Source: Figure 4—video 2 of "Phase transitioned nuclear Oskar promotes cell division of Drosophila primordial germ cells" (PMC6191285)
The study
The authors examine the physical properties and function of germ granules, membraneless protein-RNA bodies, in Drosophila embryos and in cultured cells made to express the germ plasm protein Oskar.

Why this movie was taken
It is part of the live imaging of granule behaviour in cultured Drosophila S2R+ cells, which do not normally express core germ plasm proteins. The cells were transiently transfected with the short isoform of Oskar tagged with mCherry; the signal reports Short Oskar, and the bright spots are nuclear granules containing it. Left panel: fluorescence in greyscale, with a red box whose meaning is not stated. Right panel: apparently the same field, pseudo-coloured by intensity (scale 0 to 255, dark blue low, red to white high). The printed clock runs from 0 to 1140 s. The methods for this type of experiment give one image per minute, as a single plane or in 3D; which applies here is not stated. No scale bar is visible.

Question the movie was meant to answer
How do the granules behave over time, and what happens when they come close to one another?

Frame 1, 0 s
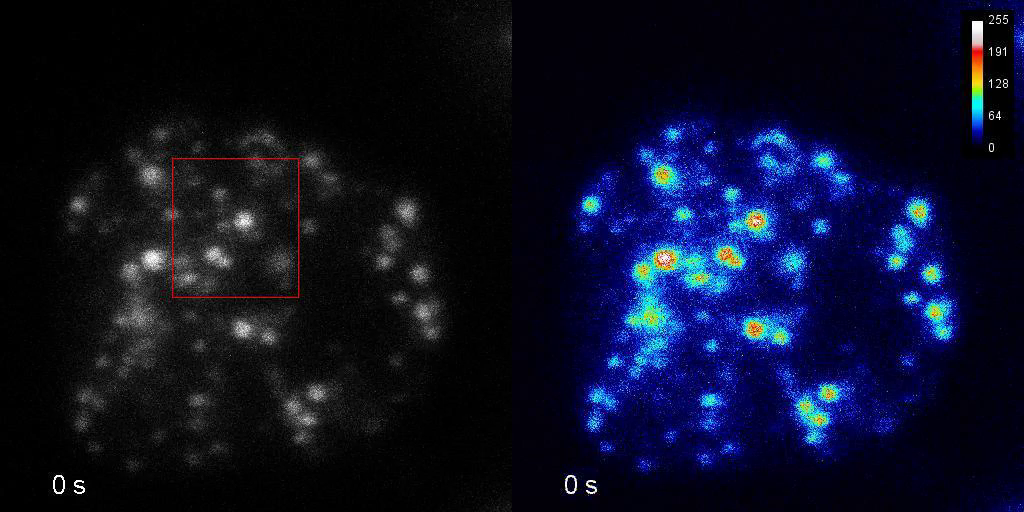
Short Oskar, the isoform that builds germ plasm in the fly oocyte, is working here in an S2R+ cell that lacks the core germ plasm proteins, so the cell tests what Oskar can assemble without them, though host proteins and RNAs may still join in. In embryos, Oskar helps organise germ granules with Vasa and maternal mRNAs, and nuclear granules also form in the primordial germ cells. Such bodies have no membrane: weak, multivalent contacts between proteins and RNA probably hold them together while molecules exchange with their surroundings. The movie asks whether granules behave like liquid drops that fuse and round up, or like stiffer bodies that touch yet keep their identity.

At time zero condensation is already well advanced. Short Oskar is concentrated in dozens of mostly rounded granules, with little signal between them. They differ in intensity, through Oskar content, depth in the nucleus, or both. Several sit in touching pairs or short chains that still show separate peaks, including one inside the boxed area; a single frame cannot say whether these are fusing, dividing or merely adjacent. A faint arc near the nuclear edge could be a hollow granule or several small ones. Granules skirt a large Oskar-poor region, possibly nucleolus or dense chromatin.

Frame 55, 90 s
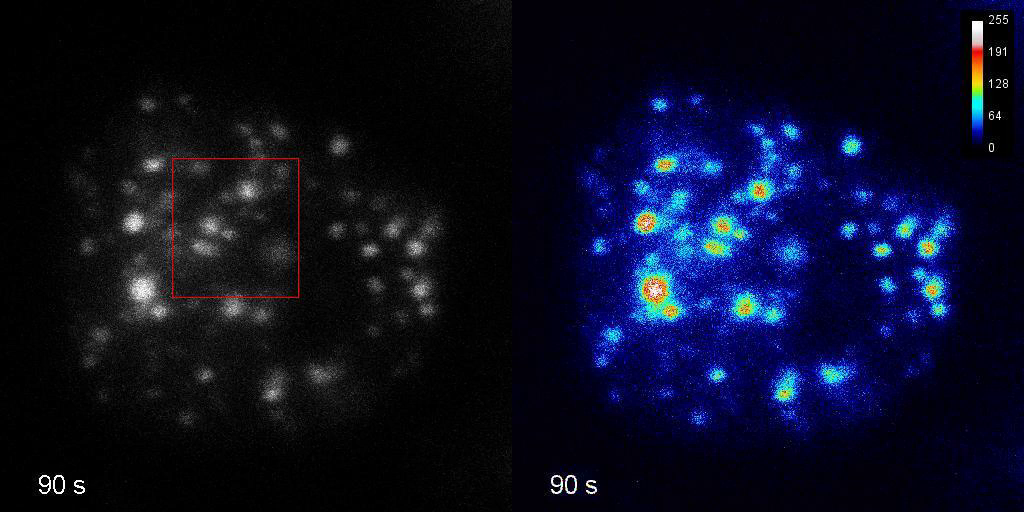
The granules are mobile but mostly keep their identity over these 90 s. In the boxed area the touching Oskar pair still has two peaks, and the pair nearer the nuclear middle also stays double. Droplets of low viscosity and high surface tension would probably have rounded into one by now, so contact alone does not make these granules merge quickly; they may be viscous, or simply tethered or overlapping in depth.

Elsewhere neighbours rearrange: the group beside the Oskar-poor region packs together, strings out into a chain by 60 s, then shows only two main bodies. That could be fusion, but granules leaving the focal plane would look the same. One granule on the opposite side becomes brighter and more compact, though its intensity fluctuates and a small partner remains distinct. Between 80 and 90 s nearly all granules jump the same way, but the neighbouring cell jumps about as far, so a shift of the sample or stage explains this better than movement of the nucleus. The faint arc did not last, which argues against a stable hollow granule.

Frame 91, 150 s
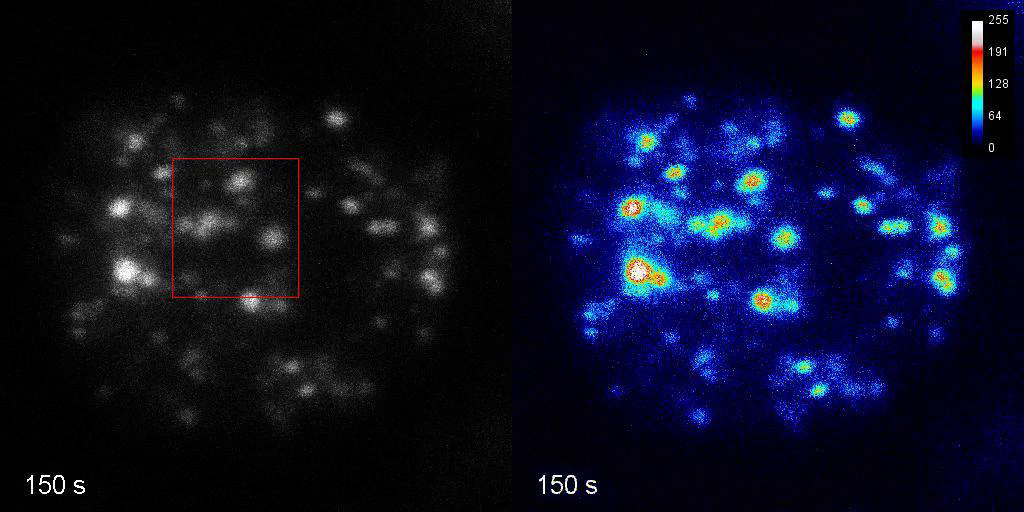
Short Oskar granules keep meeting without quickly merging, which fits viscous or partly solid bodies better than fluid drops. In the boxed area several granules crowd together, and the two brightest press close by 130 s. At 150 s they form an elongated, lobed body with neighbours on either side. This could be early fusion, but no single round granule has formed, and overlap in depth would look similar. The largest granule and its small partner are now harder to separate, yet the partner persists as a shoulder.

Near the nuclear edge, two granules lie side by side at 130 s and then move apart, so close approach, if they were at the same depth, does not commit them to fusion.

The diffuse granule bordering the Oskar-poor region becomes compact and bright after 120 s. Because granules on another side of the nucleus fade and blur over a similar period, movement through the focal plane, perhaps with nuclear tilting, explains this more simply than new Oskar recruitment.

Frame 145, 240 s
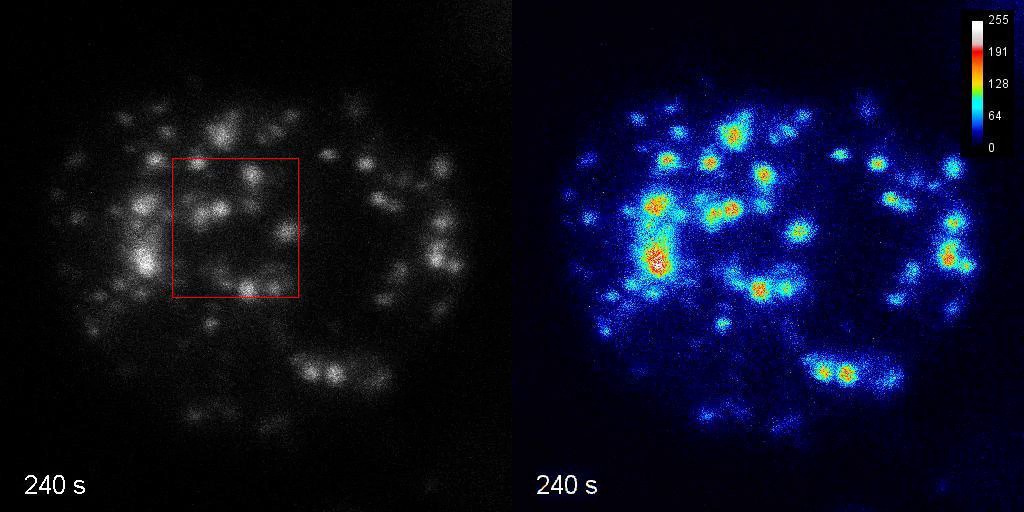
Short Oskar granules still cluster and regroup without settling into larger round bodies. The boxed pair, elongated at 150 s, resolves into two well-separated peaks by 190 s and is still double at 240 s, so the possible early fusion did not go to completion. This favours reversible contact or overlap in depth, with little sign of rapid liquid-like coalescence.

The group beside the lower margin of the Oskar-poor region is more deceptive. Its granules gather, look like one compact granule at 190 s, turn dim and diffuse at 210 s, then show two bright, rounded peaks by 240 s. Fusion followed by fission is possible, but stacking in depth and rotation through focus is simpler, though identities are uncertain.

The largest granule's small partner is no longer distinct from 180 s. That is a candidate fusion, but overlap could hide it equally well. Granules continue to line the Oskar-poor region without filling it, as if dense nuclear material excludes them.

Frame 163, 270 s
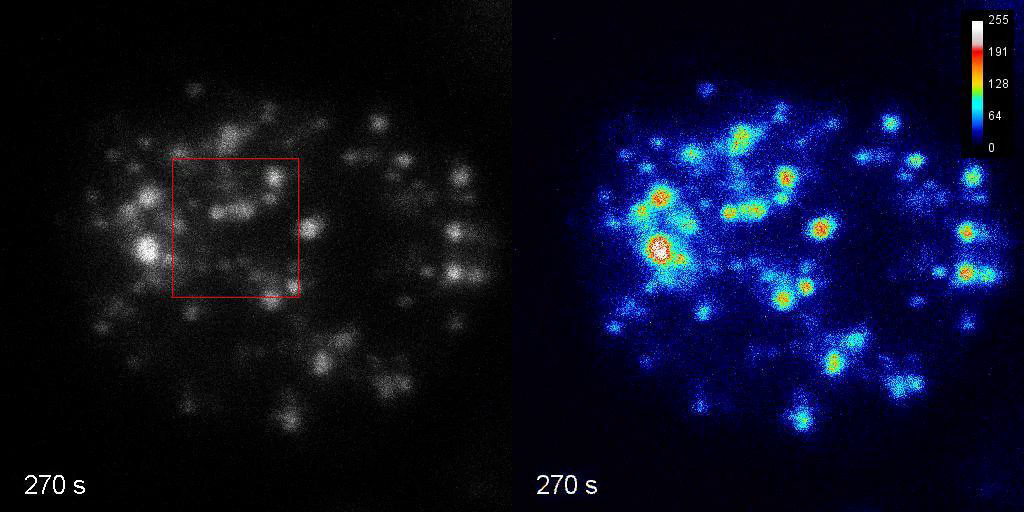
Short Oskar granules keep their contacts while the nucleus moves around them, so contact again does not lead to merging. Below the boxed pair, a large granule and its smaller neighbour turn from side by side to oblique but keep two peaks throughout, as if loosely attached or carried together by surrounding chromatin. The boxed pair forms a short chain by 270 s, still without rounding up. Near the nuclear edge, one granule separates from a touching cluster while the other two stay adjacent.

A small peak is again visible beside the largest granule at 270 s. If it is the earlier partner, this weakens the candidate fusion I noted.

Central granules shift together toward the Oskar-poor region, while those around the largest granule move much less. Meanwhile, the bright pair at the region's lower margin blurs by 250 s and is replaced by a different arrangement. Nuclear rolling or deformation probably explains both, with granules crossing the focal plane, better than rapid dissolution and reassembly.

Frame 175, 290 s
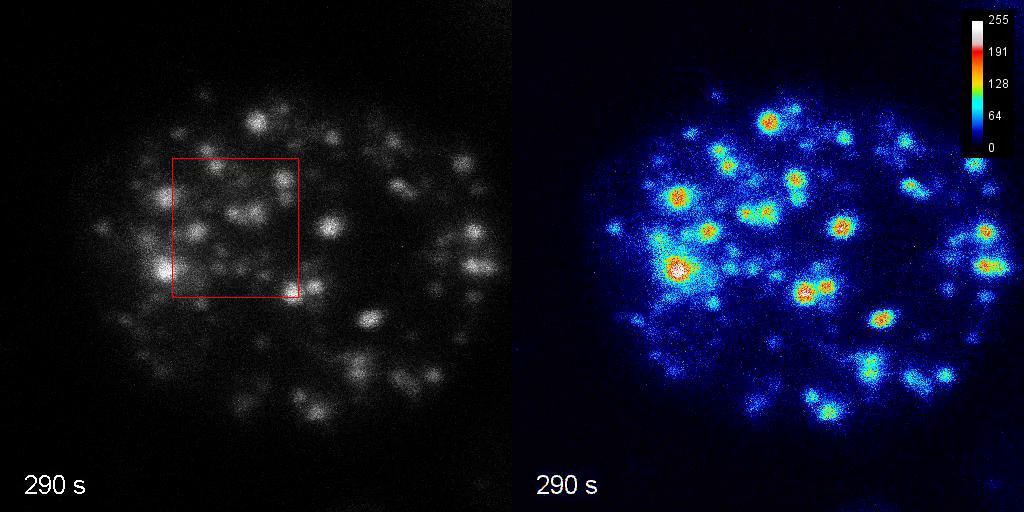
Short Oskar granules are carried along by the moving nucleus while their small-scale pairings persist, which suggests that neighbours are tethered together or held in the same patch of chromatin. Most granules drift the same way, toward the side with the Oskar-poor region, but the largest granule also moves away from its bright neighbour, so the nucleus probably deforms or tilts as well.

The boxed pair separates by 280 s and touches again at 290 s, still with two peaks. The large-and-small pair below it also opens slightly and closes again without rounding up, so repeated contact still fails to produce fusion.

Beside the Oskar-poor region, one diffuse granule becomes compact and bright, while its rounded neighbour resolves into two peaks. That could be fission, but a pair turning in depth is simpler. The largest granule lengthens at 280 s, then looks rounder, its small partner reduced to a shoulder, leaving that candidate fusion unresolved.

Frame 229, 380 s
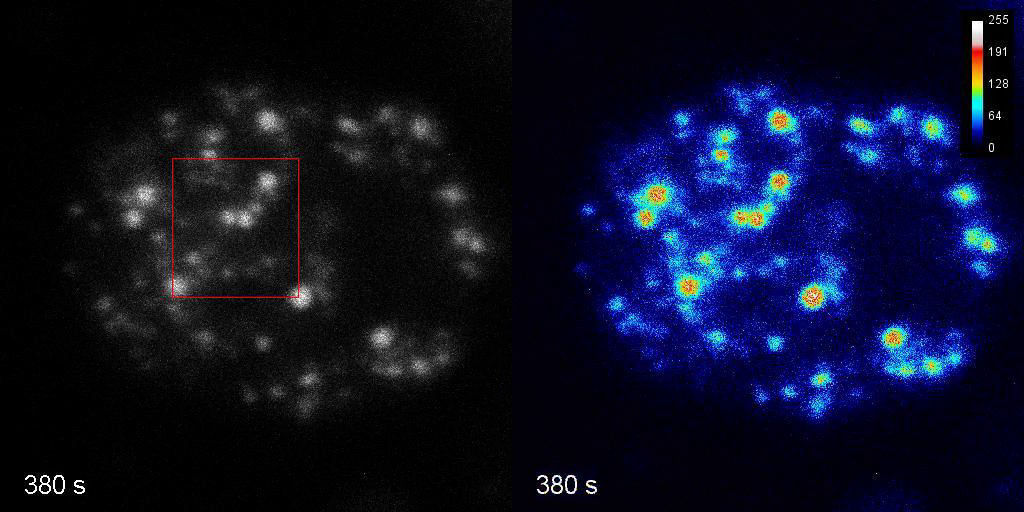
The nucleus keeps turning or deforming, and Short Oskar granules are carried through the focal plane while their contacts persist. Two granules bordering the Oskar-poor region, including the smaller of the large-and-small pair, broaden and dim together from 330 s until only haze remains. Spreading light suggests loss of focus more than dissolution, and the partner's disappearance is not good evidence of fusion: the pair had separated by 320 s, and haze still sits beside the large granule at 380 s.

With them gone, the Oskar-poor region looks larger and granules ring it, probably because the section now cuts a wider part of it, though real expansion is possible.

In the boxed area, the pair keeps two peaks, and by 380 s a small granule bridges it to a brighter one above, making a curved chain that does not round up. This best supports adhesion without rapid coalescence.

The largest granule lengthens at 320–330 s, then is lost between 350 and 360 s as a neighbour brightens, so its candidate fusion can no longer be followed.

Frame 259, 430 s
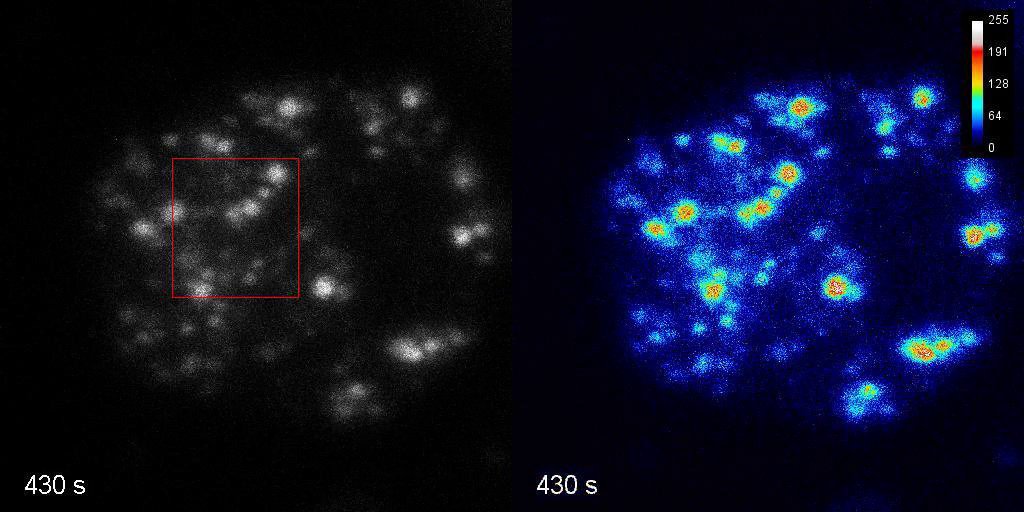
The boxed Short Oskar chain gives the clearest case yet of contact without lasting fusion. Its lower pair blends into one elongated body by 400–410 s, then resolves again, leaving four peaks in a straighter line by 430 s. Lateral overlap, focus blur or partial, reversible merging could produce the blend, but the chain never rounds up. Its staying together as it moves suggests adhesion or a shared chromatin scaffold.

The pair near the opposite nuclear edge likewise elongates, loses one clear peak at 410 s and is double again by 420 s, though identities across the dim phase are uncertain.

Beside the lower Oskar-poor region, a rounded granule approaches a neighbouring row and fades into haze at 410 s. By 430 s the row holds a brighter, elongated body with several peaks. The granule may have joined it, but loss of focus is equally plausible.

Granules still shift unevenly, probably as the nucleus moves and partly turns. The large granule regains a shoulder by 420–430 s, possibly its earlier small partner.

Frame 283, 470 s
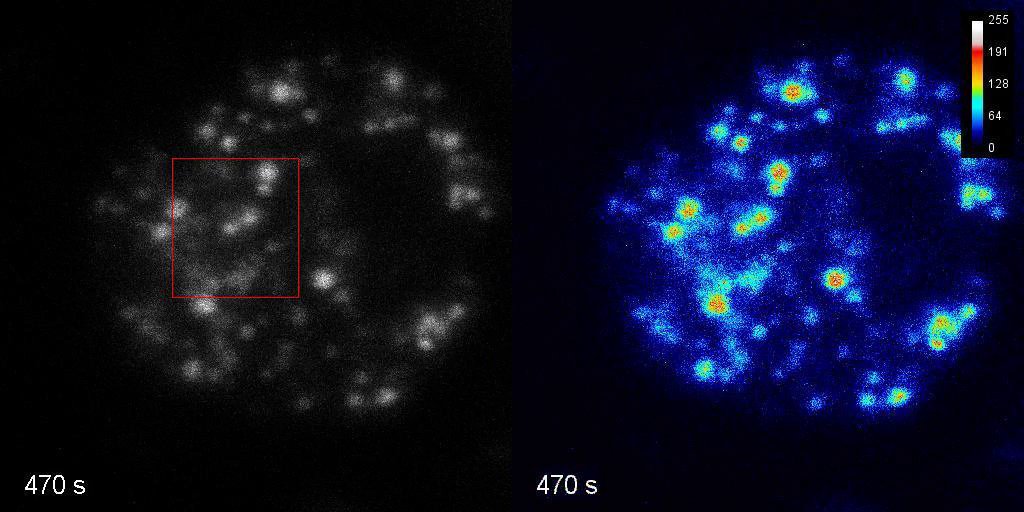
The nucleus now appears to turn partly in the plane of view. Short Oskar granules travel around the Oskar-poor region in one rotational direction, with those outside it and those below it moving along different parts of the same arc. This fits rotation better than simple drift, though changing focus shows that tilting or deformation continues.

The large granule bordering this region gives a useful test. Its small partner is a shoulder until 450 s and disappears into one bright, round body at 460 s, but a small granule stands apart by 470 s. If this is the same partner, the apparent fusion was overlap or very brief contact, and even a rounded shape in one frame is weak evidence of coalescence.

The boxed chain holds through 460 s, then opens by 470 s. The bridging granule stays beside the bright upper granule, while the lower pair remains double. Their link was therefore reversible, probably weak adhesion or a flexible chromatin scaffold. The row below the Oskar-poor region also repacks into a lobed cluster without rounding up.

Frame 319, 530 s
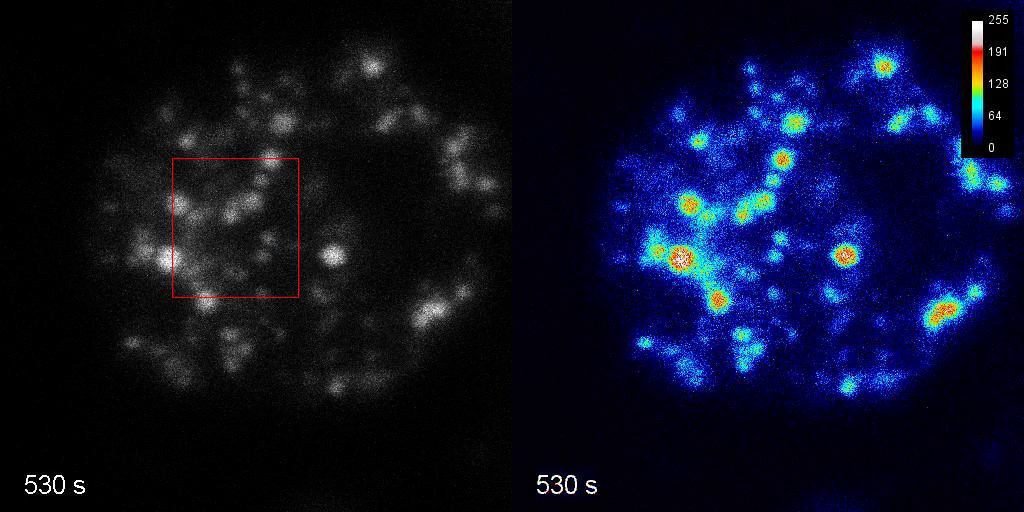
The boxed Short Oskar chain reassembles, so its links can open and re-form without fusion. The bridging granule pulls off the bright upper granule while the lower pair draws near, and from about 490 s all four form a chain that keeps separate peaks to 530 s. Reversible adhesion or a flexible chromatin scaffold fits better than liquid coalescence.

Contacts are also exchanged. Left of the chain, a touching pair separates from 500 s, and one member ends up beside a very bright granule. That granule sharpens from diffuse haze between 490 and 530 s. Entry into focus is the simplest explanation, although condensation or merging of hazy material cannot be excluded.

The large granule bordering the Oskar-poor region dims and brightens repeatedly, too erratically for Oskar loss and recruitment. A small granule, probably its former partner, lies farther away by 530 s, further weakening the apparent fusion at 460 s. Granules continue along the same rotational arc, with some tilt likely, and the lobed cluster becomes compact and elongated without rounding.

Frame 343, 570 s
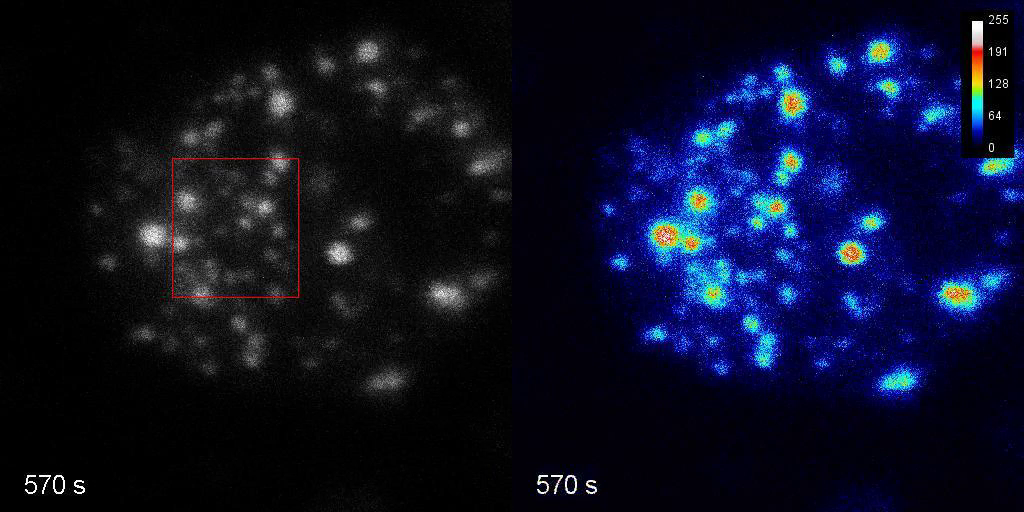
The Short Oskar granules swap partners without combining, so their contacts look adhesive but readily broken. The boxed chain opens by 540 s between the bridging granule and the lower pair. The bridge stays on the bright upper granule, nearly blends with it at 560 s, then shows its own peak again. From 550 s the lower pair reads as a triangle of three peaks; a hidden granule turning into view is simpler than fission.

To the left, a small granule appears to change hands. It lies between its former partner and the brightest granule at 540 s, then sits against the brightest one from 550 s, still distinct at 570 s.

A small granule sharpens beside the large round one at 560–570 s. The large granule never stretches or necks, so entry into focus is likelier than budding. The lobed cluster shows several peaks before compacting again, so its compact look at 530 s was not completed fusion. Granules along the lower edge continue on the same arc.

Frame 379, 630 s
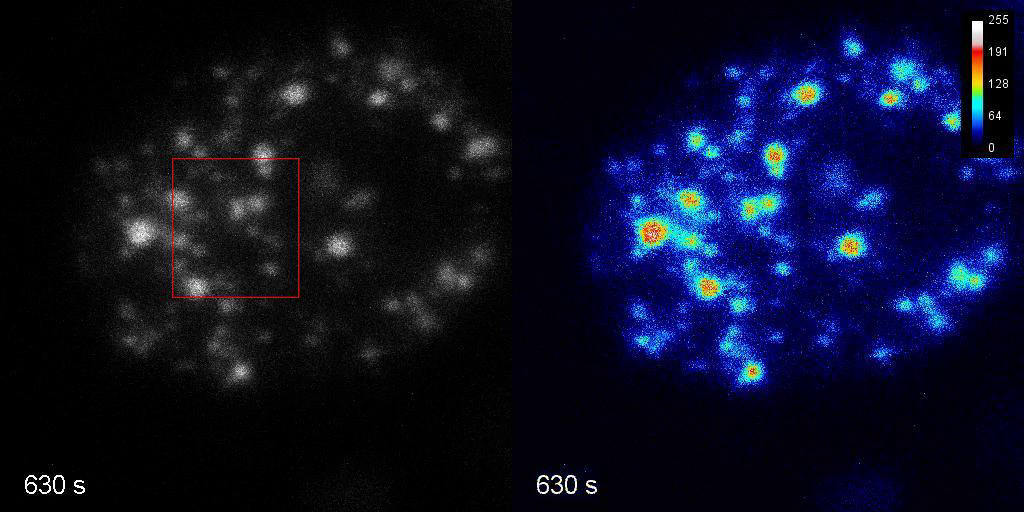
The Short Oskar granules still combine and part reversibly, which again argues against rapid liquid fusion. Left of the boxed chain, a round granule lengthens at 590 s, shows two peaks at 600 s and reads as one body again at 610 s. Fission followed by fusion would have to be very quick here; overlapping granules turning in depth is simpler. The small granule that had moved against the brightest one separates, its peak lost in haze at 590 and 620 s but distinct at 610 s.

In the chain, the bridging granule remains a shoulder on its upper partner, while the lower triangle reads as a pair by 630 s without rounding up.

Near the lower left of the box, diffuse Oskar signal becomes one compact, bright granule from 610 s. Refocusing is likely, though coalescence of the hazy material remains possible. Meanwhile the compact lobed cluster opens into separate peaks. Granules along the lower edge continue their arc, but those elsewhere diverge, so deformation or tilt now accompanies any rotation.

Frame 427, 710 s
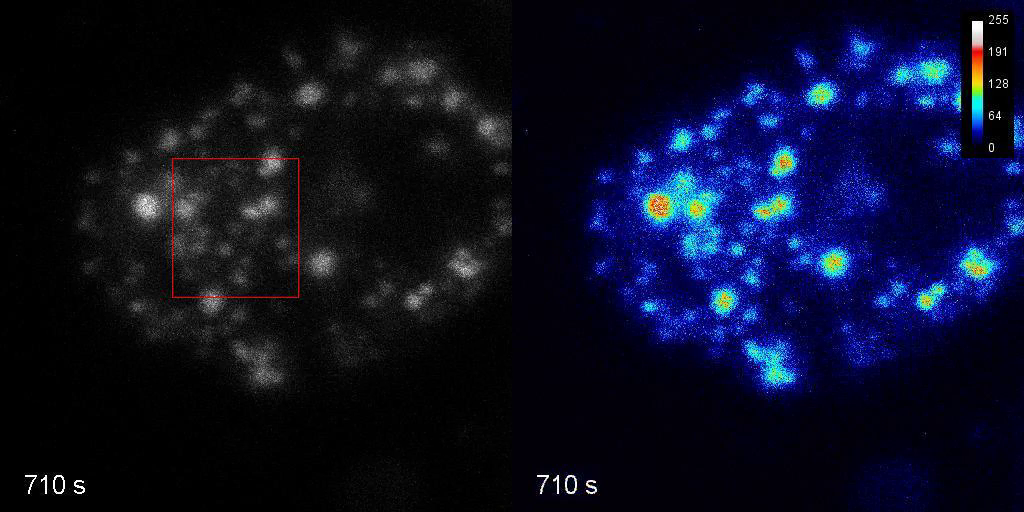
Short Oskar granules still touch and part without coalescing, so adhesion or a shared chromatin scaffold remains the best reading. The brightest granule presses against its bright neighbour around 650 s, stands clear at 670 s, closes in again by 690 s and is separable at 710 s. In the boxed chain, the lower pair nearly blends at 690 s but shows two peaks at 710 s, while the bridging granule keeps its place beneath its upper partner. Once more, near-blending is poor evidence of fusion.

Between these groups, dim Oskar signal surrounds a darker centre at 680 s and again at 710 s. It could be a hollow granule, but separate peaks at 690 s make a cluster of small granules at least as likely.

The large granule by the Oskar-poor region blurs at 690 s and partly re-forms by 710 s, as expected from passing focus. At the lower nuclear edge, one compact granule gives way to a lobed group, through gathering or tilt. Granules move in differing directions, so the nucleus is not simply rotating as a rigid body.

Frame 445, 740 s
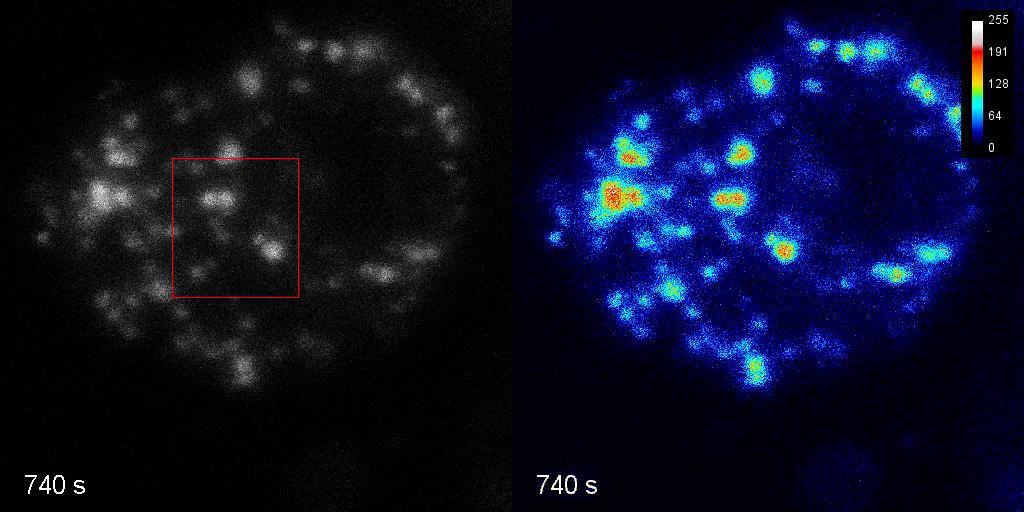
The Short Oskar granules keep changing their local contacts while the whole scene jumps sideways between 730 and 740 s. Material in the neighbouring cell jumps about as far in the same direction, so sample or stage movement explains most of this step, not travel of the nucleus. Granules in different parts of the nucleus move by slightly different amounts, so a little rotation or deformation probably accompanies it.

Contact again does not become rapid fusion. The brightest granule, just separable from its neighbour at 710 s, joins it by a bright bridge at 720 s and presses closer by 740 s, yet both peaks persist. The lower pair of the former boxed chain turns from oblique to side by side, still double. Beside the large granule at the Oskar-poor region, a small granule sharpens, closes in by 730 s and remains a separate bump at 740 s; adhesion or overlap in depth could produce this.

The ring-like signal at 710 s becomes an irregular patch, then scattered small peaks, which favours a cluster over a stable hollow granule. The round granule below it dims and spreads, probably leaving focus.

